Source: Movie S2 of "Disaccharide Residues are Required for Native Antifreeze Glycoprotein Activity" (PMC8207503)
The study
Antifreeze glycoproteins (AFGPs) from the Antarctic toothfish Dissostichus mawsoni bind ice and hinder its growth. The authors chemically alter hydroxyl groups on the protein's disaccharides and test antifreeze activity. One measure is thermal hysteresis, the gap between the melting point of an ice crystal and the lower temperature at which its growth is no longer held back.

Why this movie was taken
It belongs to a set of five, filmed during hysteresis measurements to compare ice growth with native and modified AFGPs. Here the sample is AFGP-ald, in which the C-6 hydroxyl of galactose is oxidised to an aldehyde, at 10 mg/mL in water (concentration also printed in the frame). A small seed ice crystal is watched in a nanolitre cryoscope while the sample is cooled; the stated rate for these measurements is 0.074 °C/min. Single view; no fluorescent marker is described. No clock, temperature readout or scale bar is visible in the two frames seen; frame interval and scale are not stated.

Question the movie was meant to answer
How do the shape and size of an ice crystal behave as temperature is lowered in AFGP-ald solution?

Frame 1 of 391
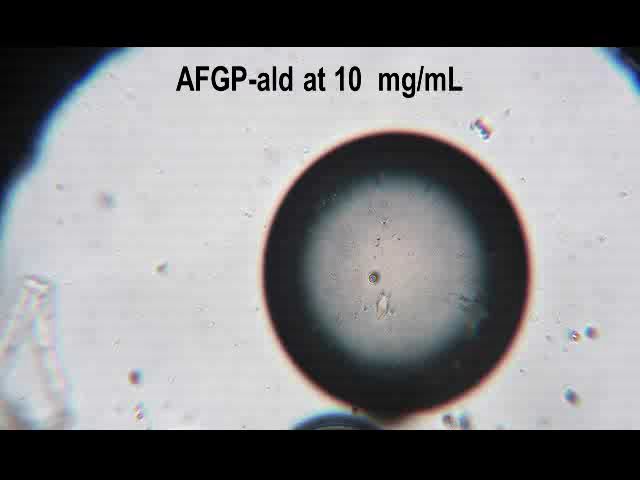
Antifreeze glycoproteins keep Antarctic toothfish from freezing by adsorbing to the surface of small ice crystals in their body fluids. Each is a chain of alanine-alanine-threonine repeats, with a galactose-N-acetylgalactosamine disaccharide on the threonines. In the usual model, bound molecules force ice to bulge between them, and that curvature lowers the local freezing point, so growth stalls until supercooling overcomes it. Native AFGPs bind mainly prism faces, typically shaping ice into hexagonal bipyramids that finally burst along the c-axis from their tips (PMC3481565, PMC7175324). Here galactose C-6 carries an aldehyde instead of a hydroxyl, so cooling will test whether that hydroxyl is needed to hold the ice.

The protein solution now sits as a nanolitre droplet, presumably in immersion oil, its broad dark rim arising from refraction at the curved interface. The droplet is still mostly liquid, with a clear centre and no ice sweeping through it. Near its middle lies an elongated body that tapers away from a wider, faceted waist. That is the bipyramid outline expected of ice whose faces are already restrained by protein, so it is probably the seed crystal. The small round body beside it is more likely a bubble or particle. One frame cannot show whether the crystal is growing or held; its response to cooling will confirm what it is.

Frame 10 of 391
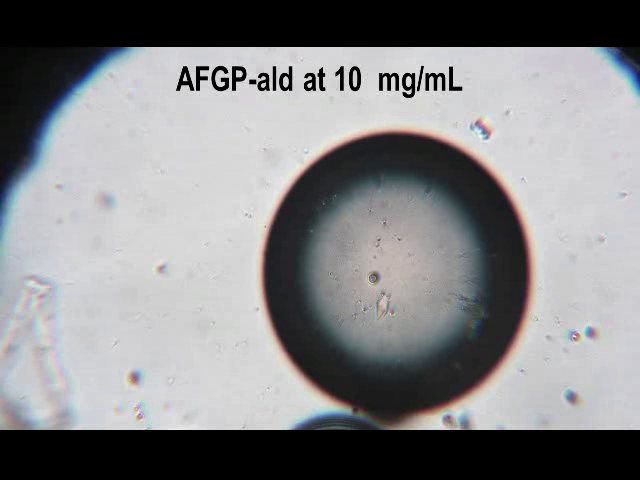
Neither candidate for the seed crystal has grown, melted or changed shape over these ten frames, and the solution around them remains liquid. The pointed body keeps its outline and tips, and the round one beside it keeps its size. The faint texture emerging toward the droplet's edge is probably the video resolving detail, not new ice.

If the pointed body is ice, this stillness is what a crystal inside the hysteresis gap would show, with adsorbed AFGP-ald pinning its surface. In water without antifreeze, a seed cooled even slightly below its melting point would visibly enlarge, typically as a rounded disc. But the stretch may be too short to test that: at 0.074 °C/min, if filmed in real time, a few frames bring almost no extra supercooling, and a seed near its melting point would also stand still. Inhibition by the aldehyde form is therefore possible but not yet shown.

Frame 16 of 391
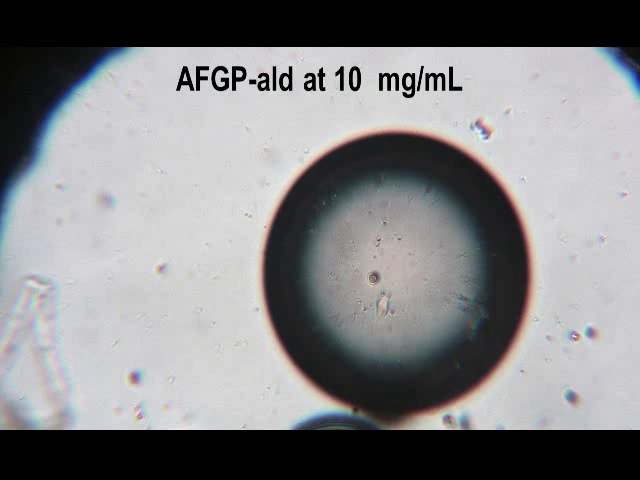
The system is still unchanged: the pointed body neither grows, shrinks nor changes its facets, and no ice front enters the liquid. If it is the seed, its surface shows no net exchange with the water that can be resolved here. That fits either AFGP-ald holding the ice inside the hysteresis gap or a crystal still close to its melting point. In other work on fish antifreeze proteins, a bipyramid held inside the gap likewise neither grows nor melts (PMC7175324).

The detail now resolved strengthens the case for ice. The body has a widest point near its middle, flat sides and two tapering ends on one straight axis, a regular form unlike the irregular specks scattered around it. Those specks crowd one tip and both flanks but do not share its shape. It also keeps its position and orientation, as a crystal resting against a surface or lodged among particles would. The bipyramid suggests that the aldehyde form can already shape ice, but a still crystal alone cannot show how strongly it is held.

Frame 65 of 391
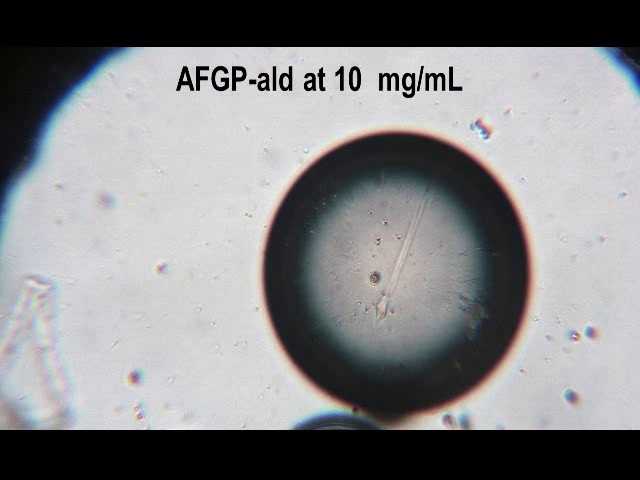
The seed crystal in AFGP-ald has escaped its hold: a needle of ice now runs out along the axis of the pointed body. That bipyramid showed no resolvable change until about frame 45. Around frames 45–49 a faint straight streak becomes visible in the liquid beyond one of its tips and lengthens in view over the next ten to fifteen frames, toward the rim and back toward that tip. By frame 65 it joins the seed to the dark rim and has widened about threefold into a narrow bar with parallel sides.

The needle lies exactly on the seed's long axis, which identifies the pointed body as the seed and the growth direction as probably the c-axis. In other AFGP solutions, ice bursts as spicules along the c-axis from the bipyramid's tips once the hysteresis gap is exceeded (PMC3481565). This is therefore probably that burst, though without a temperature readout local growth just inside the gap cannot be excluded. The slow widening means the sides, probably prism faces, are slowed by protein but not fully arrested.

A faint tail now extends from the seed's opposite tip along the same line. The unchanged round body is probably a bubble or particle.

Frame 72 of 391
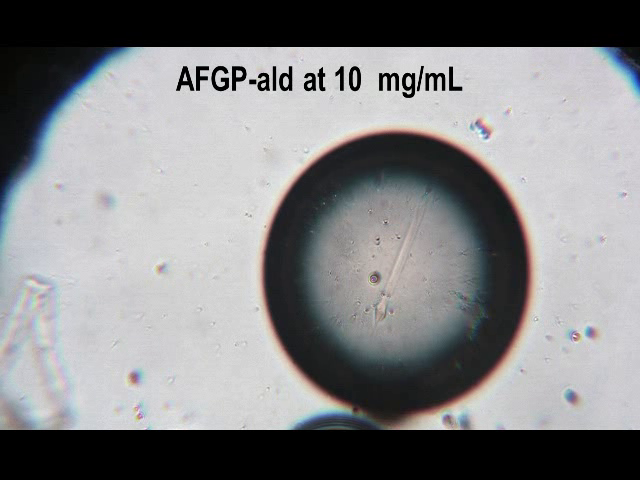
The ice bar is now only creeping outward, with AFGP-ald apparently still restraining its long sides. The bar broadens slightly over these seven frames, its edges staying straight and roughly parallel, with no side branches and no front spreading into the surrounding liquid. This is far slower than the needle's first appearance. The likely reason is that protein keeps adsorbing to the sides and slows the addition of water there without stopping it. Growth at the end hidden by the droplet's rim cannot be judged directly.

The seed, however, has begun to move. Its widest part slips slightly away from the needle along their shared axis, while the round body and the specks beside it stay in place. The needle's far end is probably meeting resistance under the rim, so that further lengthening pushes the crystal backward. The faint tail beyond the seed persists in line with the bar, fitting one continuous crystal.

The bar's edges also become fainter, which could reflect a changing cross-section or a small shift in focus, so the widening is approximate. The droplet has not frozen in one sweep; escape is confined to one axis, as expected where protein covers the prism faces.

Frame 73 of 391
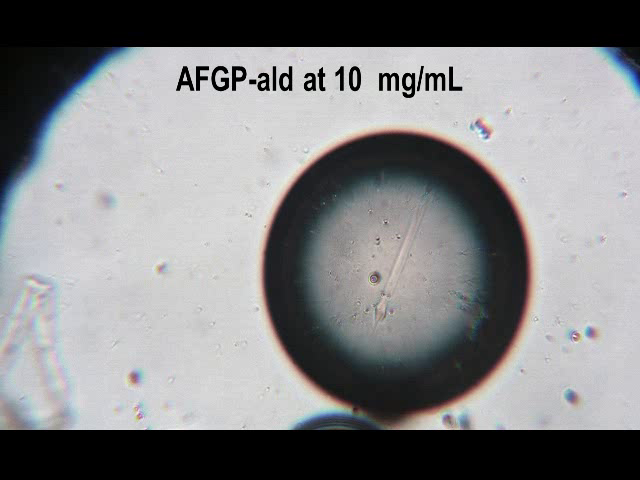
The ice does not visibly change over this single frame. The bar keeps its width and straight, parallel sides, the pointed and round bodies stay as they were, and no new ice enters the surrounding liquid. Ice that was freely growing along these sides might have advanced noticeably, so the pause is consistent with adsorbed AFGP-ald slowing the addition of water there. One frame is too short to tell slow growth from complete arrest, though, and the added cooling is probably negligible.

The faint tail beyond the pointed body still lies in line with the bar, but its slight difference in contrast is no larger than the video's frame-to-frame flicker and does not show growth or melting. The same flicker means the fading of the bar's edges that I noted at frame 72 should not be read as a change in crystal cross-section.

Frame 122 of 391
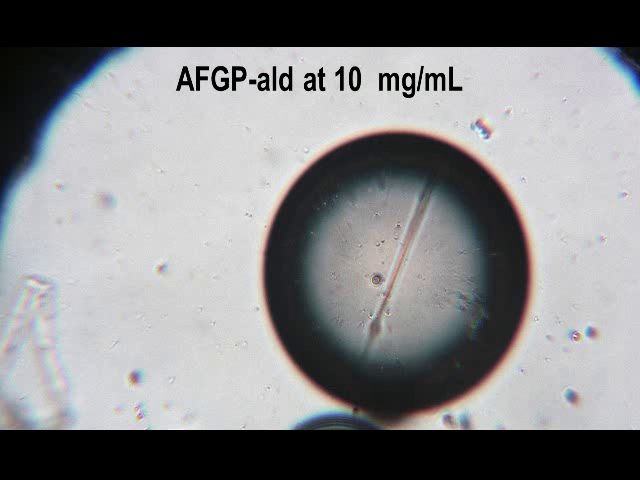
The ice keeps growing along its own axis in AFGP-ald and pushes its own seed backward across the droplet. The seed's widest part slides steadily away from the needle, by roughly half the seed's length since frame 73, while the round body and most specks near it stay where they were. The needle's leading end is probably blocked at the droplet's surface, so added length drives the whole crystal the other way. This movement confirms that the pointed body is part of the ice and not debris.

Meanwhile the faint tail beyond the seed strengthens and lengthens from about frame 89, reaching the opposite rim by frame 122, so ice now spans the visible interior. It gets there much more slowly than the needle first appeared. The seed blunts, darkens and remains as a diamond-shaped swelling on the bar.

The bar nearly doubles in width and gains a dark core with bright flanks while the surrounding specks stay sharp, so it is probably also thickening in depth and bending light more. Its sides remain straight and unbranched, and the adjacent liquid unfrozen. Adsorbed protein is therefore probably still slowing the sides, while the tips escape more easily. AFGP-ald thus retains ice-shaping activity, but this ice is no longer arrested.

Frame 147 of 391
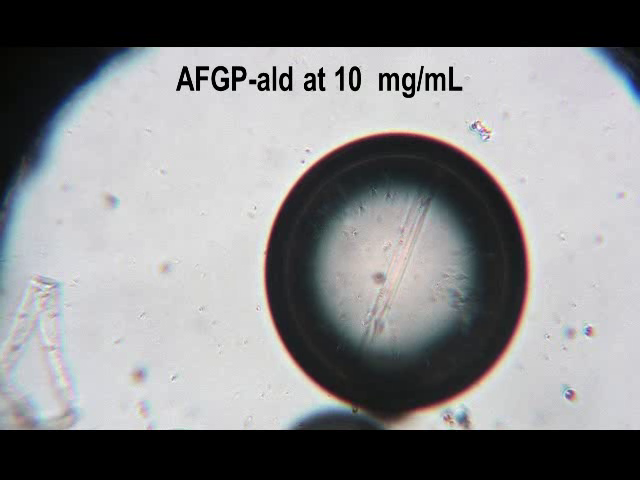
The ice in AFGP-ald is now thickening mainly sideways, slowly and with straight flanks. Between frames 122 and about 139 the bar broadens along its length, including the thinner part near the seed, and its near edge closes much of the gap to the round body. The seed's backward slide slows almost to a stop, probably because both ends of the ice now lie under the rim. No branches form and the liquid on either side stays clear. This fits adsorbed protein slowing water's addition to the long faces without fully pinning them, so deeper supercooling probably lets the faces creep outward while staying flat.

From about frame 139 the focus moves, so the shrinking clear centre is not ice advancing from the rim. The new focus resolves several parallel lines around a clear interior, as edges of a faceted prism or plate might look, though adjacent parallel crystals are possible. The dark core disappears with this refocusing, so its loss does not mean the ice has thinned. The seed still shows as a swelling on the bar's axis, now partly resolved from it because the two are probably not at exactly the same depth.

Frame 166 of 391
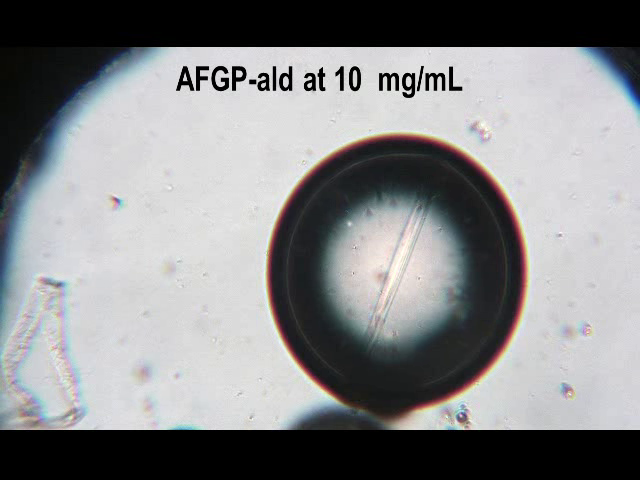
The hidden ends of the ice are now reaching the droplet's surface. The fine bright ring inside the rim, smooth at first, becomes kinked from about frame 160, exactly where the bar's axis crosses it. By frame 166 the rim at the bar's other end, beside the neighbouring dark body, begins to deform as well. The tips are therefore probably still gaining water along the axis, even though they cannot be seen.

The long faces show no clear advance over the same interval. They stay parallel and unbranched, and the solution on both sides stays liquid, so continued cooling has not let the crystal escape sideways. This fits AFGP-ald still hindering the addition of water to those faces, though slow thickening could go unseen. The focus keeps moving, which accounts for the shrinking clear centre, the brighter core and the round body's apparent contact with the ice.

That focal change does reveal depth. The seed's swelling blurs away while the bar stays sharp through its position, so the newer ice probably lies partly at another level than the seed it grew from. The parallel lines persist within the bar, compatible with the edges of a faceted prism, but closely stacked crystals remain possible.

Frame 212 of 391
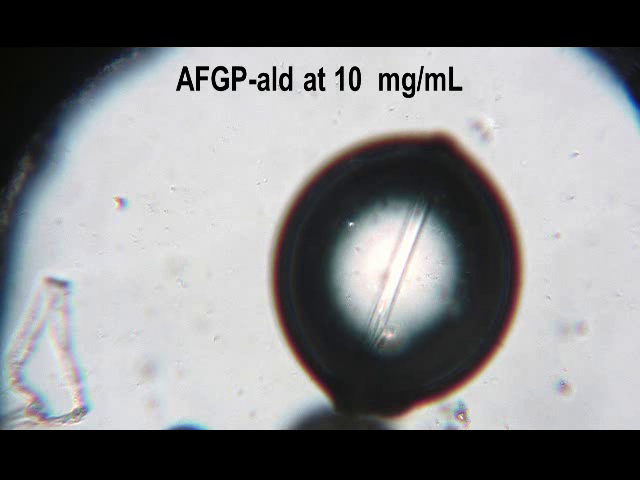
The ice is now lengthening at both ends, hard enough to push the droplet's boundary outward. A corner appears in the outer rim by about frame 174, exactly where the bar's axis meets it, and sharpens steadily to frame 212. The opposite end also draws out into a shoulder near the neighbouring dark body, so the droplet becomes about 5 per cent longer along the bar while it narrows across it. The crystal's hidden tips are probably pressing on the droplet's surface, which surface tension stretches over them like a tent over a pole.

This elongation is gradual, with no sudden burst, while the long faces stay straight and unbranched with little clear widening. It supports AFGP-ald still hindering those faces, probably prism faces, while water joins the tips, probably along the c-axis. Changing focus and droplet curvature make small changes in bar width unreliable. Growth concealed by the rim shows itself through the droplet's shape, so axial growth is slowed at most, not arrested.

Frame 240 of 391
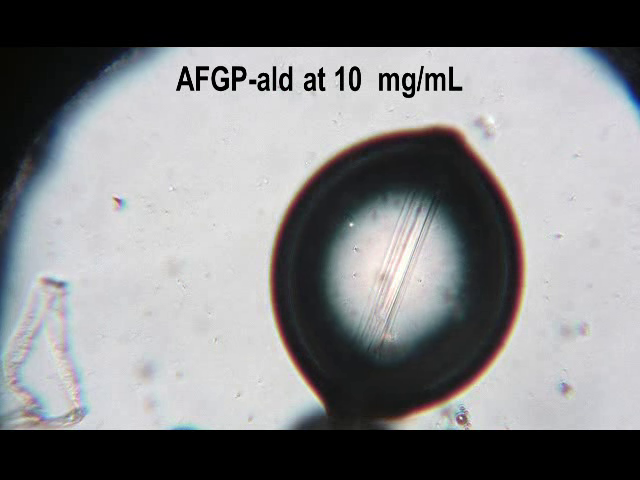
The ice keeps lengthening while its body resolves into a sheaf of fine parallel ridges or needles. The droplet's pointed corner moves further out along the crystal axis and its opposite end draws out more, so the hidden tips are probably still gaining water and stretching the droplet's surface. From about frame 231, extra straight lines appear beside the bright core, mostly on the flank toward the round body, and by frame 240 the striated band looks wider. Refocusing sharpens the lines late in the interval, so part of this apparent broadening may be ice that was already there.

All the lines run along the same axis, without side branches. In other AFGP solutions, ice escaping inhibition grows as spicules along the c-axis (PMC3481565), and protein on the prism faces here probably channels growth likewise. Steps or grooves on one crystal would look similar, so a bundle of needles and one ridged crystal cannot yet be told apart. AFGP-ald still appears to direct growth, without stopping it.

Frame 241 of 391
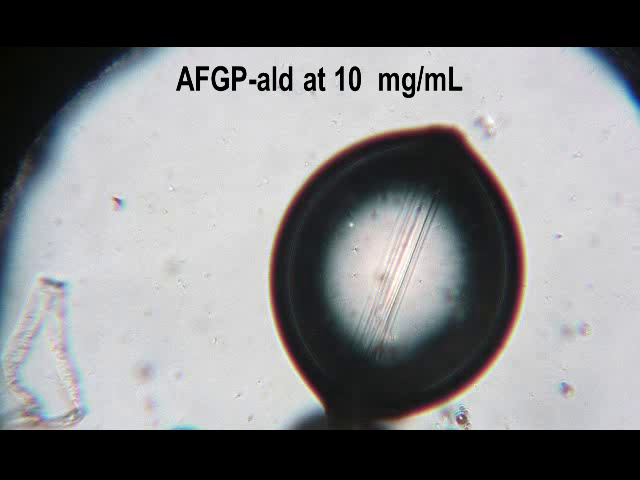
The ice shows no resolvable growth over this single frame. The parallel ridges or needles keep their number, spacing and common axis as far as can be made out, no side branches appear, and the liquid on either side stays clear. The droplet's pointed corner also holds its place, so the hidden tips have not lurched forward in a burst.

The ridges look slightly crisper on both flanks of the bright core, but the specks and the droplet's rim change in sharpness at the same moment, so this is focus or video refresh rather than new ice. That supports my caution at frame 240 that part of the apparent broadening was ice already present. The pause is compatible with AFGP-ald still slowing the long faces, but one frame adds too little cooling to separate slow growth from arrest.

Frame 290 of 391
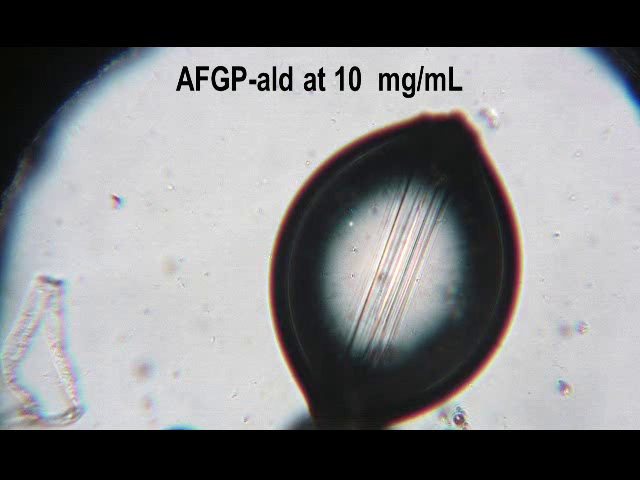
The ice is broadening by adding parallel ridges or needles on both flanks while its ends keep pushing outward. On the flank toward the round body, fine new lines, already beyond that body, advance steadily through the whole interval, moving the sheaf's edge roughly half as far again from the crystal axis. On the opposite flank the edge steps outward by about frame 257, then advances little, as the liquid gap to a small speck there narrows. Nearby specks stay about equally sharp, so this broadening is more convincingly growth than that at frame 240. Inside the sheaf, one line toward the round body strengthens sharply by frame 290 without moving, probably as a face or step becomes more pronounced.

The droplet's single corner becomes two projections joined by a short, flatter edge, and its other end draws out further. Two tips probably now press on the droplet's surface, favouring a bundle of needles, though the edges of one blunt crystal could look similar. All lines remain parallel and unbranched, so AFGP-ald probably still hinders the long faces while permitting gradual axial growth and new ridges beside existing ice.

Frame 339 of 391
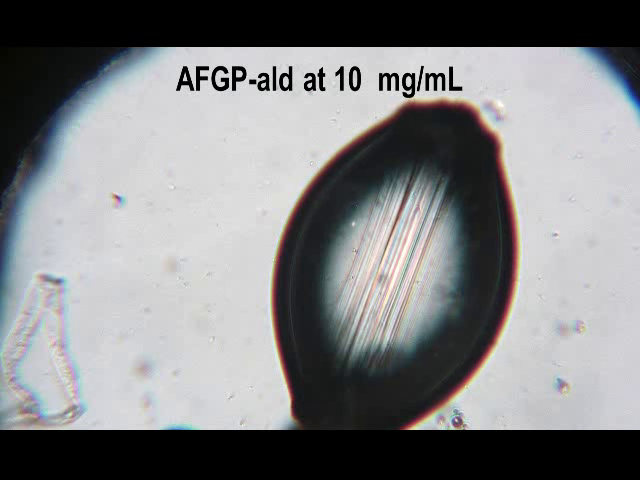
The ice keeps spreading sideways on both flanks by adding fine parallel ridges or needles, while its tips keep advancing. On the flank toward the round body, the outermost lines continue the steady advance already under way and reach specks well out in the formerly clear liquid by about frame 339. On the flank away from it, where spread had been slower, fine lines now fill in past the small speck they had been approaching. The specks stay about equally sharp, so this is growth rather than refocusing.

A further shoulder rises on the droplet's rim by about frame 306 and sharpens, the blunt end widens, and the opposite end draws out, making the droplet about 5 per cent longer over the interval. Several tips at different positions probably press on the surface, strengthening the case for a bundle of needles over one blunt crystal.

Every line shares one axis, without side branches or a sudden burst. AFGP-ald probably still hinders prism faces, so ice widens by starting new ridges alongside old ones rather than by smooth lateral growth. Protein rejected by the ice may also concentrate between needles, but that cannot be seen. The ice is shaped, yet clearly not held.

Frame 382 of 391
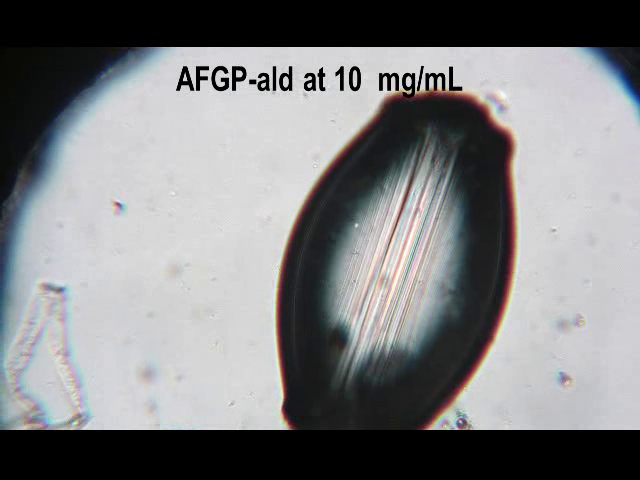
The ice in AFGP-ald keeps lengthening as a wide bundle, with no sudden sweep through the droplet. The droplet's leading end pushes outward and broadens, its two shoulders now standing apart with a notch beside one of them, while its middle narrows and the opposite corner draws out. Separate groups of tips are therefore probably advancing at different rates and stretching a nearly fixed volume of solution along their shared axis. The striated ice also comes into view further toward the leading end, probably partly because the stretched surface bends light less there, so this is not all new length.

Fine parallel lines now cover most of the visible interior without branching. On the flank toward the round body their outer limit comes close to the dark rim by about frame 357 and moves little afterwards, so sideways spread can hardly be followed any further. AFGP-ald probably still hinders the prism faces, so ice spreads by adding ridges or needles. A dark patch appears beside the sheaf's trailing end by about frame 356 and persists; it could be a gas bubble expelled by freezing or a distorted droplet surface. The modified protein still shapes ice, but does not hold it at these temperatures.

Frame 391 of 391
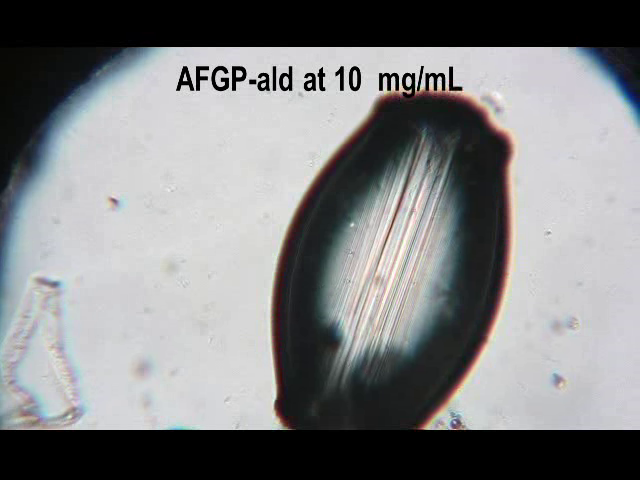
The ice shows no clear new growth in these last frames. The sheaf keeps its parallel, unbranched ridges or needles, and no sudden sweep crosses the droplet. Specks outside the droplet shift along with it and focus softens, so the whole view has moved; any slight broadening of the leading end is too small to call growth. The dark patch by the trailing end persists, its identity still open.

Over the whole movie, a bipyramidal seed in AFGP-ald first stood still, then sent a needle out along its axis and was itself pushed backward, and the ice finally lengthened and widened into a bundle sharing that axis, with the droplet stretching around its tips. A faceted, stationary seed followed by escape along one axis is what native AFGPs give in other work (PMC3481565, PMC7175324). The modified protein therefore probably still binds and hinders the prism faces, so oxidising the galactose C-6 hydroxyl does not abolish ice shaping. Protection was eventually exceeded, but without temperatures neither the hysteresis gap nor how much activity was lost can be read from this movie.

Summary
Toothfish AFGPs adsorb to ice and, in the usual model, curve its surface between bound molecules so that growth stalls until supercooling is deep enough. Here galactose C-6 carries an aldehyde. Through about frame 45 a small bipyramidal seed crystal showed no resolvable growth or melting. Around frames 45–49 a straight needle became visible on the seed's own axis, joined one of its tips to the rim by frame 65, and by frame 72 was a bar with parallel sides. From about frame 60 the seed was pushed backward along that axis, by roughly two-thirds of its own length by frame 134, while nearby specks stayed put. A tail from its other tip reached the opposite rim between frames 89 and 122, and the bar broadened slowly to about frame 139. From about frame 160 its hidden tips probably reached the droplet's surface, and from frame 174 they pushed its outer boundary outward. From frame 231 the ice resolved into parallel ridges or needles. These spread on both flanks, faster toward the round body, and by frame 357 the sheaf filled most of the visible interior of a strongly elongated droplet. AFGP-ald probably hindered the long prism faces while the tips advanced along the c-axis. These are frame numbers; real times are unknown.

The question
As the sample is cooled, the seed in AFGP-ald first stays a small bipyramid of fixed size (frames 1–45). It then escapes as a thin needle along its axis, becomes a straight bar (frames 72–166), and lengthens and widens into a sheaf sharing that axis (frames 240–391). It never visibly branches, and no sudden sweep crosses the droplet.

The movie answers the question well for shape and only partly for size. A held bipyramid followed by spicular growth from its tips is the pattern described for native AFGPs at the end of the hysteresis gap (PMC3481565, PMC7175324), and the companion movie of native AFGP 1-5 shows much the same sequence, including a seed displaced along its axis. In the companion movies of the other two modified forms, the seed instead lengthens gradually. The needle therefore probably marks the end of the gap here. The temperatures, the seed's earlier shaping, and the crystal's true length beneath the dark rim are not shown, so the size of the gap cannot be read.

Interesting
First, the needle pushes its own seed backward (frames 60–134) before the outer rim deforms visibly. The leading tip probably meets the droplet's surface and further growth drives the crystal the other way. I am confident of the movement, less of its cause. Imaging in depth, or a larger droplet, would test this.

Second, the ice widens by adding parallel ridges or needles (frames 240–357), unevenly on its two flanks. New growth may start beside faces that protein still blocks, though steps on one crystal could look similar. I am fairly sure of the pattern, less of its cause. Polarised light or X-ray diffraction would test for a shared orientation, and fluorescent AFGP-ald would show where protein binds.

Third, ice stretches the droplet, by about a quarter along its axis between frames 166 and 368, and raises separate shoulders, so groups of tips probably advance independently. I am confident of the deformation, moderately of the separate tips. Protein concentrated in the remaining liquid, released heat or confinement could each slow this growth; filming at constant temperature, with a clock, would help separate them.

